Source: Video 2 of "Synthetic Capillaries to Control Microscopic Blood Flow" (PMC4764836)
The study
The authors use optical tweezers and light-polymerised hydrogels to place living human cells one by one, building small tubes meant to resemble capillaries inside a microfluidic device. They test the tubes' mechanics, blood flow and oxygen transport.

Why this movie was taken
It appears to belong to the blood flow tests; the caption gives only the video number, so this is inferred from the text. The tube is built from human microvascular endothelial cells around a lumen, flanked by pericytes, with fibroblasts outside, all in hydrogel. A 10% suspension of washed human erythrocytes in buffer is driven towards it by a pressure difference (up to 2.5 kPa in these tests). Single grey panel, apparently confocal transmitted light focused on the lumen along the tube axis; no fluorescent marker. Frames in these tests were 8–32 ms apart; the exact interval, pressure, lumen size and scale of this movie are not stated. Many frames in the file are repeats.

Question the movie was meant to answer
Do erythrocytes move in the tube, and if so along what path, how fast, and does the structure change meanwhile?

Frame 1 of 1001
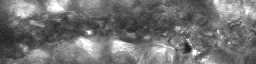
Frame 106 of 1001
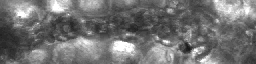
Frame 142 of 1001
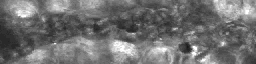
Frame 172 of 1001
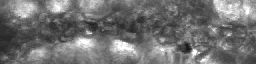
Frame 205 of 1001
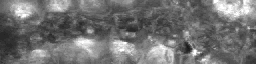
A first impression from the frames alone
Erythrocytes speed up where the channel appears to widen. The tracked steps rise from about a sixth of a cell width per distinct image in mid-lumen to nearly half a width beyond the dark body, although the flanking cells are further apart there. For a sealed tube, conservation of volume predicts slowing if the cross-section grows. The band also changes at about the same place, from a darker, densely granular texture to a paler, patchier one. Less haemoglobin in the light path would be consistent with a shallower channel. Other readings are a focal plane nearer the fast axis, or a second stream running above, below or outside the cell-built tube and joining at the dark body. The last would matter most, because the measured flow would not all be capillary flow. Which of these holds is inference.

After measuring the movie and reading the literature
Blood cells speed up over two still cells
In the one hand-built capillary filmed here, red blood cells in the imaged plane travel about three times faster over a short stretch where two stationary cells sit in the light path; a shallower channel there is the likeliest reason, but the film records no depth, so the cause is untested.

First, what cannot be tested: this movie has one focal plane, so lumen depth, speed at other depths and total flux are unknown. Any cause below is inference, from one site in one tube.

The speed-up itself is real. Of 291 features followed past the dark body, 279 move faster beyond it (124 of 127 with stricter matching). Correlating all kept images gives about 1.3-2 pixels per image through the left and middle lumen and about 5 beyond, in 10 of 10 time blocks. Streaks steepen there in raw kymographs, and flanking cells stay still. Three time lags agree, so it is not aliasing.

The geometry needs correcting. The moving band is no wider at the fast stretch than just before it, though wider than in mid-lumen, and the fast core narrows. The patch is local: speed falls to about 2 pixels at the right edge. Averaging the movie shows two stationary round cells in the patch. The tubes have endothelial floor and roof layers, so such cells could make the lumen shallow without narrowing it from above. The paper reports an irregular cross-section and velocity falling with local area (Fig. 4e).

Several measurements go against this. None of five other stationary structures in or beside the lumen shows a speed-up, and the fastest point lies over the gap between the two cells. Brightness changes before the jump, not at it. I therefore put a shallow stretch at about 45%.

Two rivals remain. The focal plane may meet a faster layer at the patch: the supplement's mean for this movie, 0.082 mm/s, is several times below Fig. 4e at comparable pressure, though mislabelled conditions would explain that too, and red-cell velocimetry is known to be depth-biased. Or a second stream may join. Blurred shadows over the left flanking cells move about ten times faster than the in-focus cells, above a shifted-time null. They fade before mid-frame and I could not connect them with the patch. A test of whether the zones' speeds fluctuate together lacked power.

The other movies do not settle it: V1 gives a hint that may be aliased, V4 could not be measured.

Acceleration where a lumen is smaller is already in the source paper and in contraction channels. What is left as new is one fast patch and some unexplained out-of-focus motion, which a depth scan would resolve.

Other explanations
1) Focal-depth effect, about 0.3: the plane crosses slow layers upstream and a faster layer at the patch. For: V2's quoted mean, 0.082 mm/s at 1 kPa and 560 um2, is several times below Fig. 4e for 1.0 kPa at 400-460 um2 (about 0.4-0.5 mm/s) and for 1.5 kPa at similar area; mislabelled conditions would do the same. Red-cell correlation velocimetry is depth-biased (PMC3447936). Against: the stationary cells look fairly sharp in the fast zone, where near-wall flow should be slow. Untested: needs a focus series.

2) Second stream in another plane, joining or becoming visible at the dark body, about 0.2. For: over left flanking cells, blurred shadows move about 12-22 px per image, roughly ten times the in-focus lumen, correlation 0.27-0.44 at lag 1 against a shifted-time null of 0.17-0.19 (also 18), at 5 of 5 such reference points (bottom-left x=40, 50, 60; top-left x=15, 30). Against: 6-8 px by x=75-115, about 0 at x=160; not connected to the patch. Could be reservoir flow or out-of-focus lumen. Untested.

3) Artefact (aliasing, repeats, drift), <0.05: lags agree, no repeats, controls still.

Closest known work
Nearest: PMC4764836, the source (opened). Same: erythrocyte velocity varies along such tubes and is higher where lumen area is smaller. Left as new: only the location and size of one fast patch in V2, its overlap with two stationary cells, and fast out-of-focus shadows.

PMC10608998 (passages opened): tracked erythrocytes accelerate nearly linearly in a contraction of known shape; same physics, fabricated channel.

PMC3447936 (passages opened): red-cell velocimetry underestimates flow by up to about 50% through in- and out-of-focus mixing; bears on the focus rival; chick vessels.

PMC4641192 (abstract only): wall microvilli and effective capillary diameter; different structure.

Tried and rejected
Repeats: none. Aliasing: lags 1-3 agree. Drift: controls about 0. A velocity spectrum for a hidden fast component inside the lumen: inconclusive, one ridge plus peaks repeating at aliased velocities.

Speed-fluctuation coupling: left and mid-lumen co-vary (r=0.53), mid and fast zone hardly (r=0.20-0.35), which goes against a single series flow. But two adjacent rows within the fast zone also fail to co-vary (r=0.17 and 0.05), so the test lacks power either way.

Stationary structures as a general predictor of speed-up: fails, 0 of 5 others. Top-left shadows vary by reference point. V4 correlation failed.

